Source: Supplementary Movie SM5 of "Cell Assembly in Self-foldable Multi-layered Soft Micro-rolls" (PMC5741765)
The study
The authors make transparent two-layer films of silk fibroin and parylene-C on a sacrificial calcium-alginate layer. Adding EDTA dissolves the alginate, and the films are designed to roll into tubes ("micro-rolls") around cells suspended on their surface. They test the rolls as a way to enclose, culture and handle adherent mammalian cells.

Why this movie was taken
It belongs to the tests of handling cell-laden micro-rolls in culture medium with a glass capillary and picolitre fluid flow. The view is transmitted light through a microscope, with no fluorescent marker. An on-screen caption says "Withdraw, pick up, and convey the targeted cell-laden micro-roll". The related figure uses rolls 400 µm long. The cell type is not stated for this movie; the paper's cell-line encapsulation tests use CHO and HEK cells. Single panel; playback is labelled 2×, with no clock printed. Scale bar 100 µm.

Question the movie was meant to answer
How do a micro-roll and the cells in it behave when handled with a glass capillary, and can the roll's position be controlled this way?

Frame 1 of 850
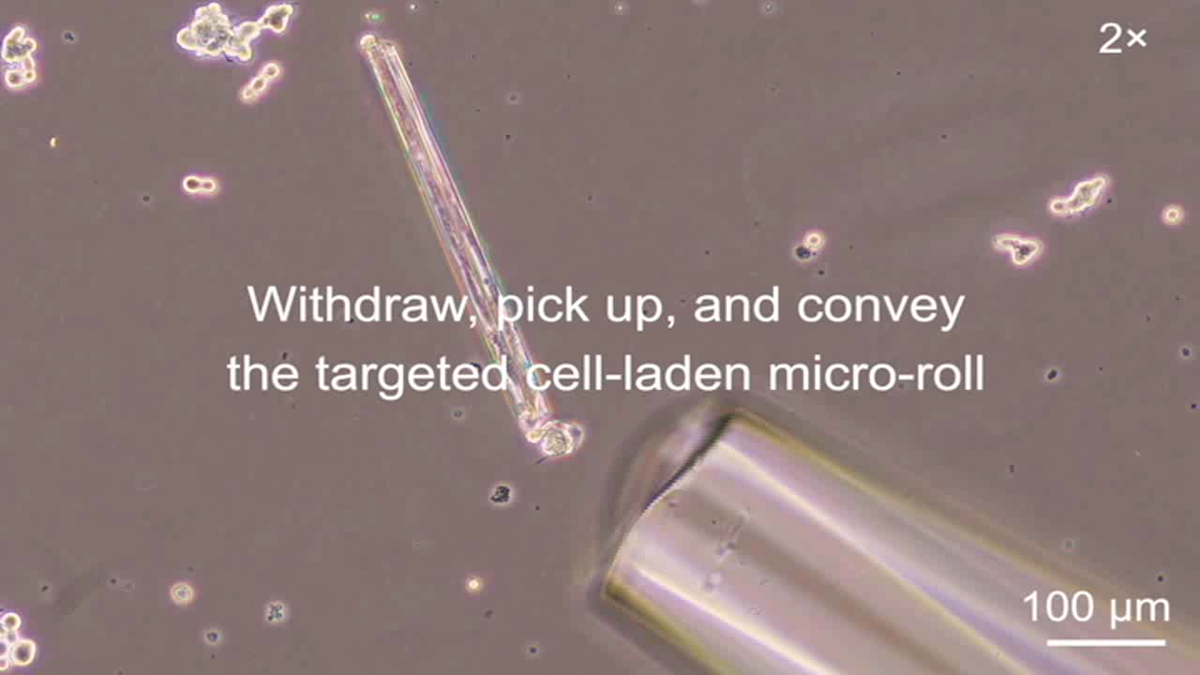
The system is a small group of mammalian cells enclosed in a rolled silk fibroin–parylene-C film, which acts as a thin-walled, open-ended tube. Adherent cells normally hold a surface through integrins bound to adsorbed or secreted matrix, and hold each other through cadherins; inside a roll, the film gives them a wall to grip and confines them so that they can pack into a fibre-like column. Rolling has already finished here: the tube is straight, roughly 380 µm long and about 30 µm wide, so only one or two cells fit across it. Granular, refractile texture along its length fits cells lining or filling the lumen, though individual borders are hard to resolve. A knot of rounded cells protrudes from the end nearest the capillary, probably held by cell–cell contacts.

Outside, cells left unenclosed sit singly, in pairs and in clumps. Most are round and bright-edged, so they are poorly spread and probably only loosely attached; a few small dark bodies may be dead cells or debris.

The capillary, with a mouth near 190 µm across, waits beside the roll without touching it. Suction will test whether wall and adhesions keep the cells together as the roll moves as one unit.

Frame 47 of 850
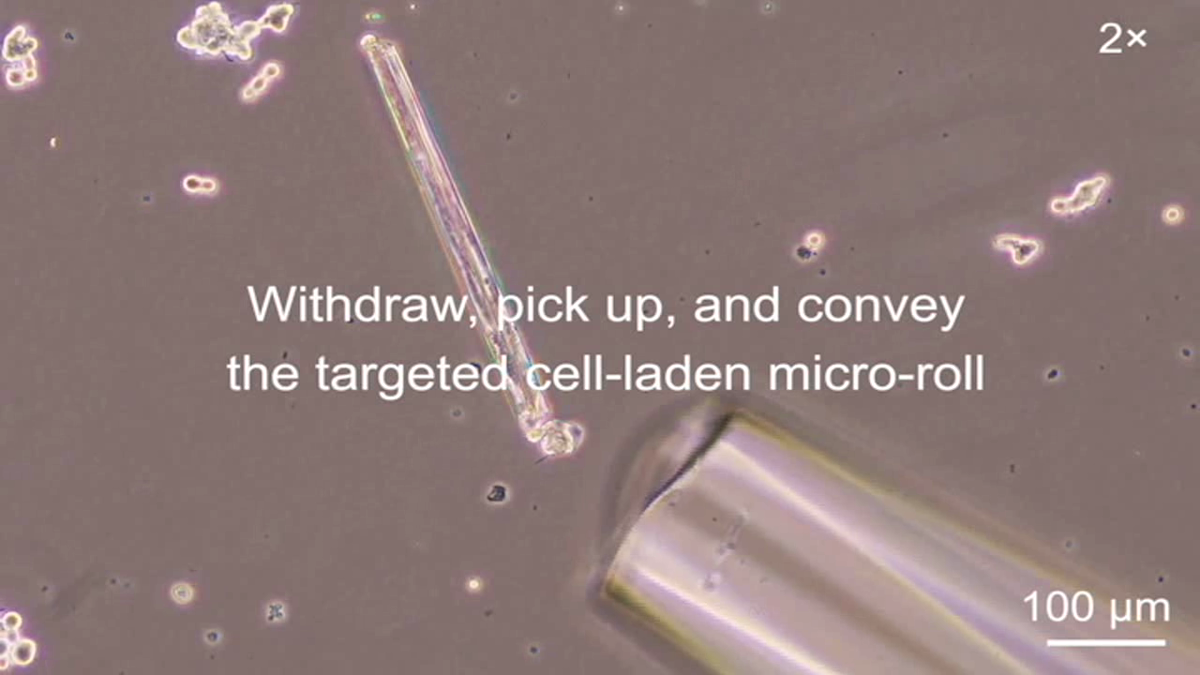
The enclosed cells and their roll are still at rest. The roll has not shifted, turned or bent, and the knot of rounded cells at its open end keeps its outline, so the capillary is not yet pulling on it with any visible effect. The unenclosed cells and clumps also hold their places. Only a small dark body near the knot creeps about 3 µm, and it moves away from the capillary mouth rather than into it. That fits slight drift of a loose dead cell or debris, not suction.

This stillness gives a useful baseline, because later movement of the roll can be credited to the capillary or its flow rather than to background currents. It does not show how firmly anything is attached, since resting weight alone could hold the roll and cells in still medium. Cell spreading and contraction usually take minutes or longer, so no shape change is expected over a few seconds.

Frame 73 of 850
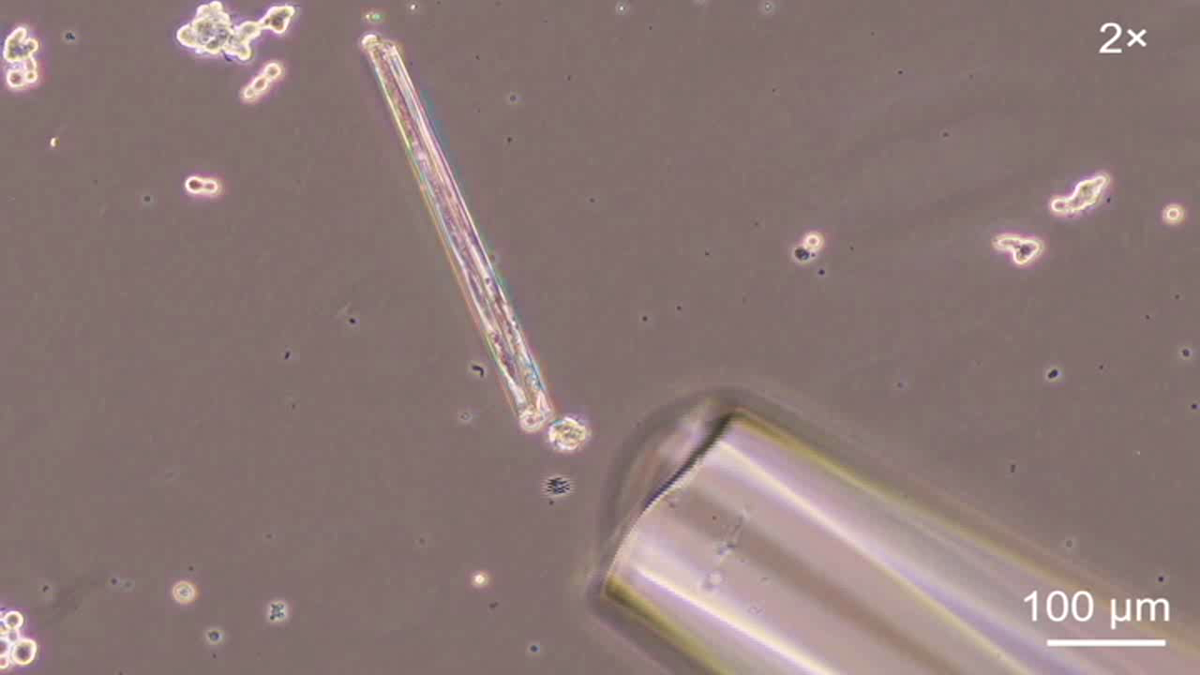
The exposed cells are now peeling away from the enclosed column, probably because the capillary has begun to draw in medium. Loose material responds first: the dark body beside the knot reverses its earlier creep and speeds up over about 50 µm toward the capillary, while a lone rounded cell shifts only several micrometres.

The knot moves about 8 µm the same way, opening a narrow gap at the roll's end. Its cells stay together and a rounded cell remains at the roll mouth, so the link to the roll gave way before the contacts within the knot. This weakens my earlier idea that cell–cell contacts held the knot firmly there; it may have been barely attached. Its rounder outline probably reflects turning in the flow, since active compaction usually takes much longer.

The roll has not visibly moved, and its contents look unchanged. Drag is still too weak to overcome its weight or contact with the dish, while the film probably shelters the cells inside.

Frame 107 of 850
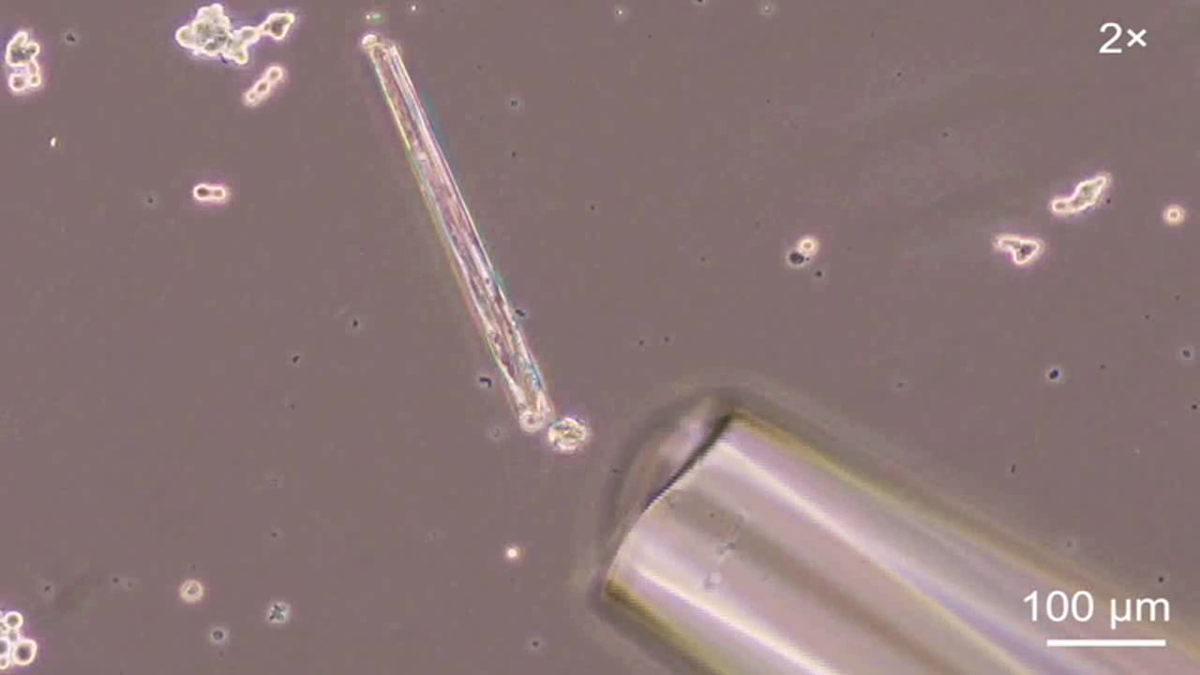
Suction now draws medium in from all around the mouth, sorting the cells by how firmly they are held. The dark body enters the capillary early on, and a speck slides about 50 µm along the roll's outer wall toward it. A lone rounded cell travels roughly 35 µm at a fairly steady pace, as expected of a cell with little or no adhesion. A more distant single cell and two pairs shift only about 5–8 µm, whereas most larger clumps stay put, probably because of their weight or a few attachments to the dish.

The knot stops after its small displacement, although it sits nearer the mouth than the moving lone cell. That makes my earlier reading of a broken link doubtful: a remaining cell contact or matrix strand may tether it to the roll, or it may grip the dish. The roll and its contents remain in place despite flow along the flank, so the pull still does not exceed the roll's weight, friction or adhesion.

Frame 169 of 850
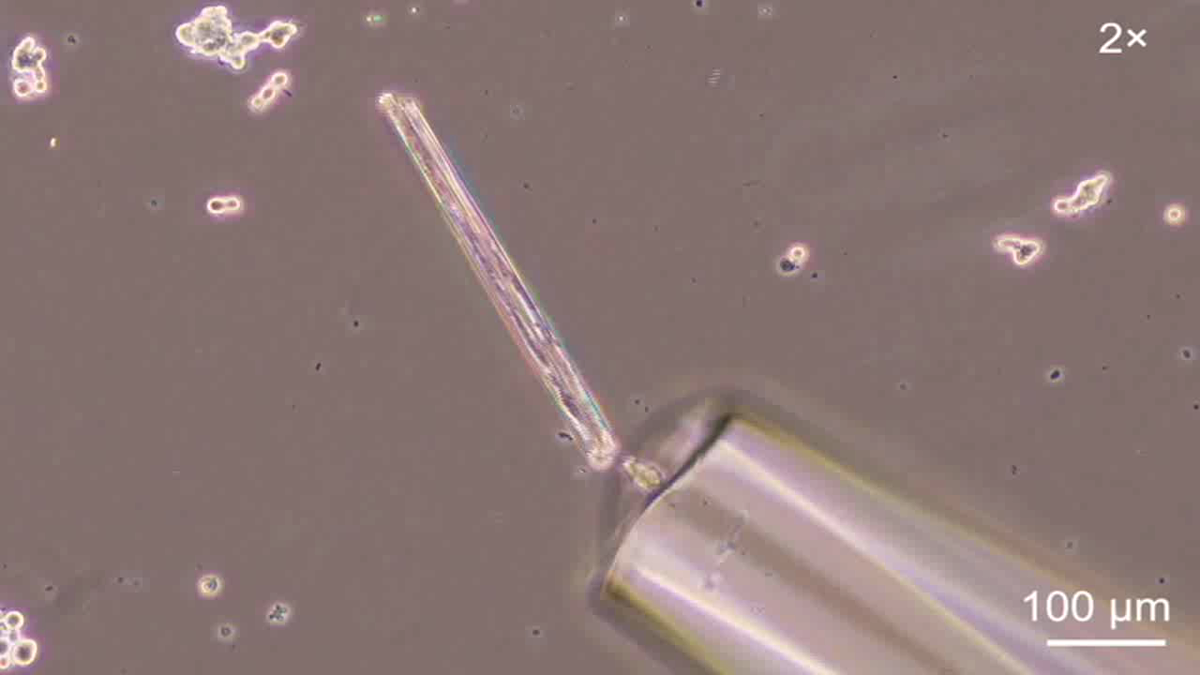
The flow now overcomes whatever held the roll, and the film and its enclosed cells move as one body. The knot yields first, edging about 10 µm further from the roll and lengthening along the pull. The roll then breaks away and accelerates, its near end covering roughly 65 µm and reaching the capillary mouth while its far end covers about 50 µm. It therefore swings about 8° toward the capillary's axis, as expected when drag is strongest near the mouth.

The gap between knot and roll stops widening once the roll moves, and the knot tapers toward the roll. This supports a tether, probably a cell contact or matrix strand pulled taut, though both could simply ride the same flow. The knot's stretching is probably passive.

The roll stays straight, the rounded cell remains at its mouth, and no cells visibly escape, so wall and adhesions withstand this pull. The lone cell has disappeared at the mouth, probably drawn inside. Distant pairs slide up to about 16 µm, while some clumps remain fixed.

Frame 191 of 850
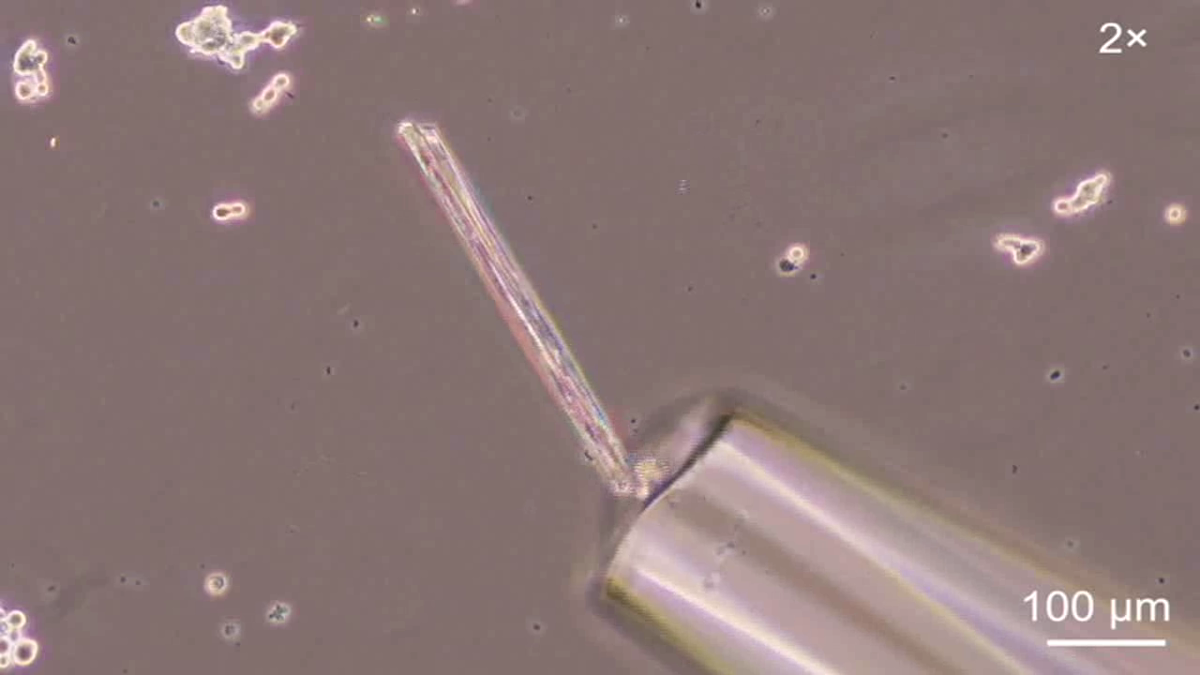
The cell-laden roll slides another 30 µm or so toward the capillary, most of it early, then nearly stalls at the rim with a last small shift. Both ends travel about the same distance and the angle holds, so the roll is no longer swinging toward the capillary's axis. Flow has not stopped, because a distant pair and a single cell still creep about 5 µm. The slowdown is therefore more likely contact with the rim or the trapped knot.

The knot barely advances, and the roll catches up with it until the gap closes. It now looks shorter and rounder, probably slackened or pressed passively between roll and glass. A taut tether is no longer needed to explain the earlier shape, though a slack link remains possible.

The roll stays straight and no cells visibly leave it. The streaks along it shift, probably because it turns slightly about its long axis; cells would rarely rearrange this quickly. A dark particle on its flank travels with it, so it may be stuck to the film.

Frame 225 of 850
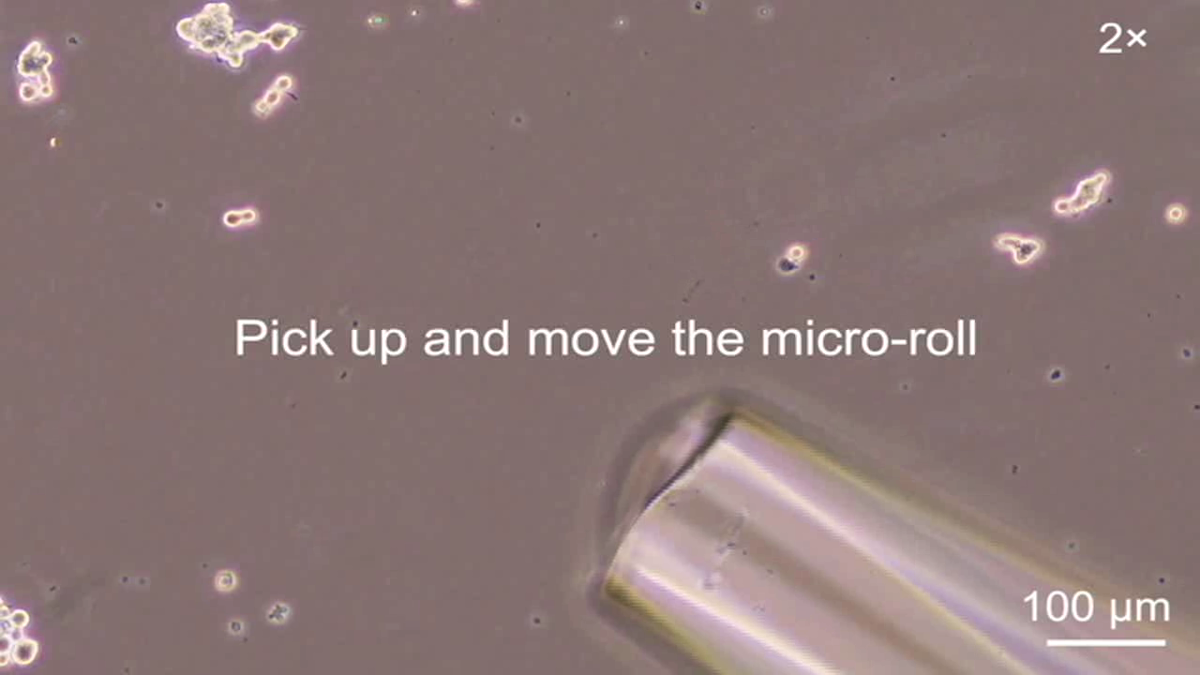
The whole assembly, film and enclosed cells together, is now swallowed by the capillary, so the stall at the rim was only temporary. The knot goes first: it lies inside the mouth while the roll's near end is still at the rim, and the roll follows at once. The knot may therefore have been blocking the way, or it may have led the roll in on a short link; shared flow alone could also give this order. Once inside, faster flow could pull directly on the roll. It enters end-first, swinging about another 10–15° toward the capillary axis, then accelerates: its far end moves about 95 µm, and soon afterward the roll is out of view. The slight bow during entry may be real flexing or motion blur.

No visible trail of cells is left outside, consistent with the wall keeping them together, but their retention and viability cannot be judged inside the glass. The dark particle I thought was stuck to the film stays briefly at the rim, so it was not firmly attached.

Beyond the mouth, a pair and a single cell creep roughly 8–10 µm and then slow, suggesting that suction is easing. Larger clumps stay put, so capture is selective.

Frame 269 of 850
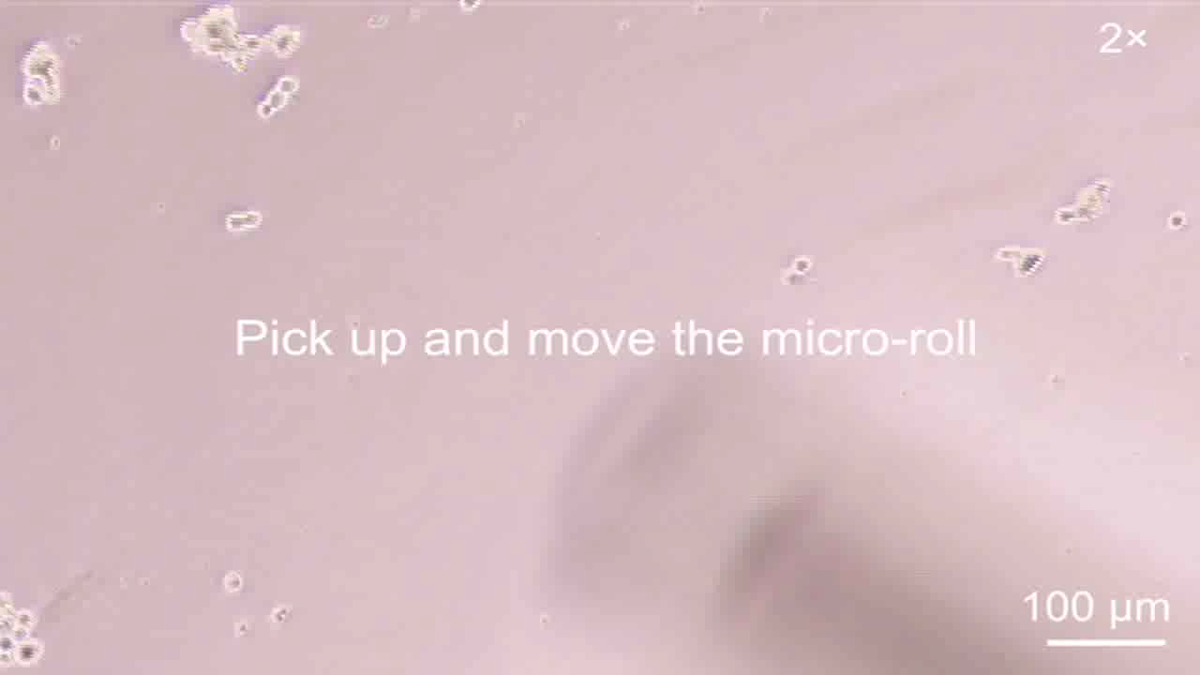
The roll and its cells are now being held in the capillary rather than pulled further. For most of the interval nothing outside moves, including the loosely held pair and single cell that crept earlier. This supports the idea that suction was easing, and inflow at the mouth has probably nearly stopped. Lower flow would spare the enclosed cells further shear, though they remain out of view and their condition is unknown.

Late in the interval the capillary blurs strongly while the cells on the dish stay recognisable, so it has probably been lifted to begin conveying the roll. The unenclosed cells keep their grouping; their shared displacement of several micrometres is probably a view shift rather than migration or flow. Their bright edges dim as the whole background brightens, which reflects changed illumination, not spreading or death. No roll or cells are seen falling from the mouth, but the blur could hide small losses.

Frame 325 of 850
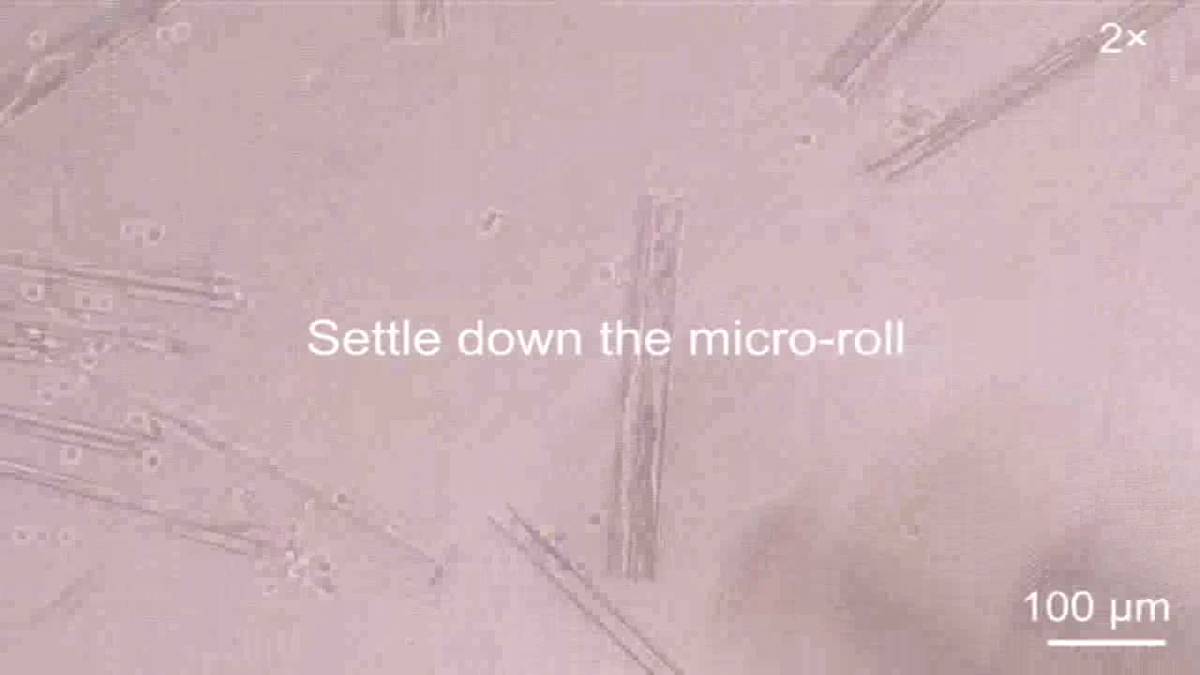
The cell-laden roll is probably being carried through the medium inside the glass, sheltered from most of the shear outside, although neither film nor cells can be seen there. At first, the unenclosed cells keep their positions and grouping below the lifted capillary, so there is no sign of strong inflow or outflow at the mouth. All the cells then shift together by about 70 µm and come most of the way back within a few frames, and soon afterward they streak together in the opposite direction, while the capillary stays in place. The dish is therefore moving beneath the capillary, and the cells are not being swept by suction.

The journey is not shown to its end: the moving scene dissolves into a new one, with both capillary outlines briefly overlaid, so the blurring capillary is an edit rather than a change of height. The destination holds many rolls lying at different angles, with single round cells between them. Several show two clear walls and a mostly transparent lumen, so they probably contain few or no cells. The roll nearest the capillary has more granular contents, suggesting partial filling, but it cannot be identified as the carried one. Release is not visible yet, so the cells' retention during transport remains untested.

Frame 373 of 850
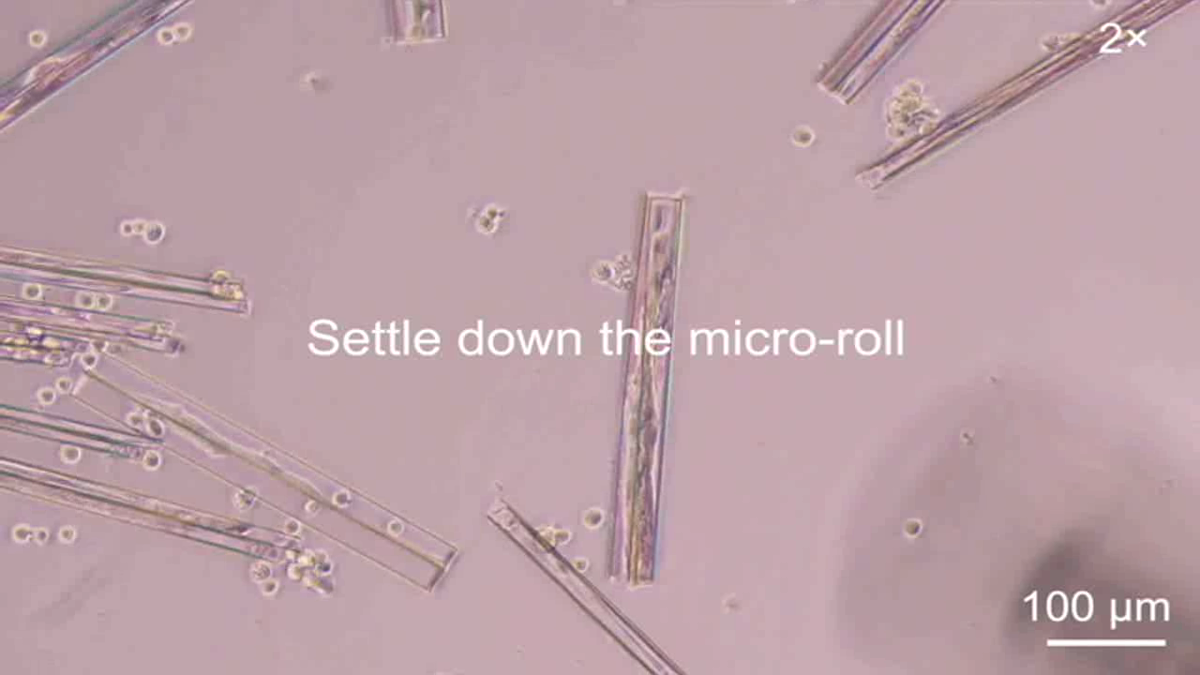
The carried roll and its cells are still inside the capillary, and the system is waiting for release. The loose single cell lying under the capillary's blurred outline keeps its place, as do the free cells around it, so there is no detectable outflow at the dish surface. Early on, the last of the previous scene fades out; after that, the capillary's shadow stays put. It remains out of focus while the cells on the dish are sharp, so its tip is probably still above the floor.

The clearer view corrects my earlier impression that several destination rolls were nearly empty: several contain granular or wavy material that fits enclosed cells, although film folds could add to the streaks. The central roll has such material along much of its length, with a clearer stretch at one end, suggesting uneven filling. By contrast, the free cells remain round and bright-edged, so they look poorly spread. The unmoving neighbours give a baseline for judging the release flow.

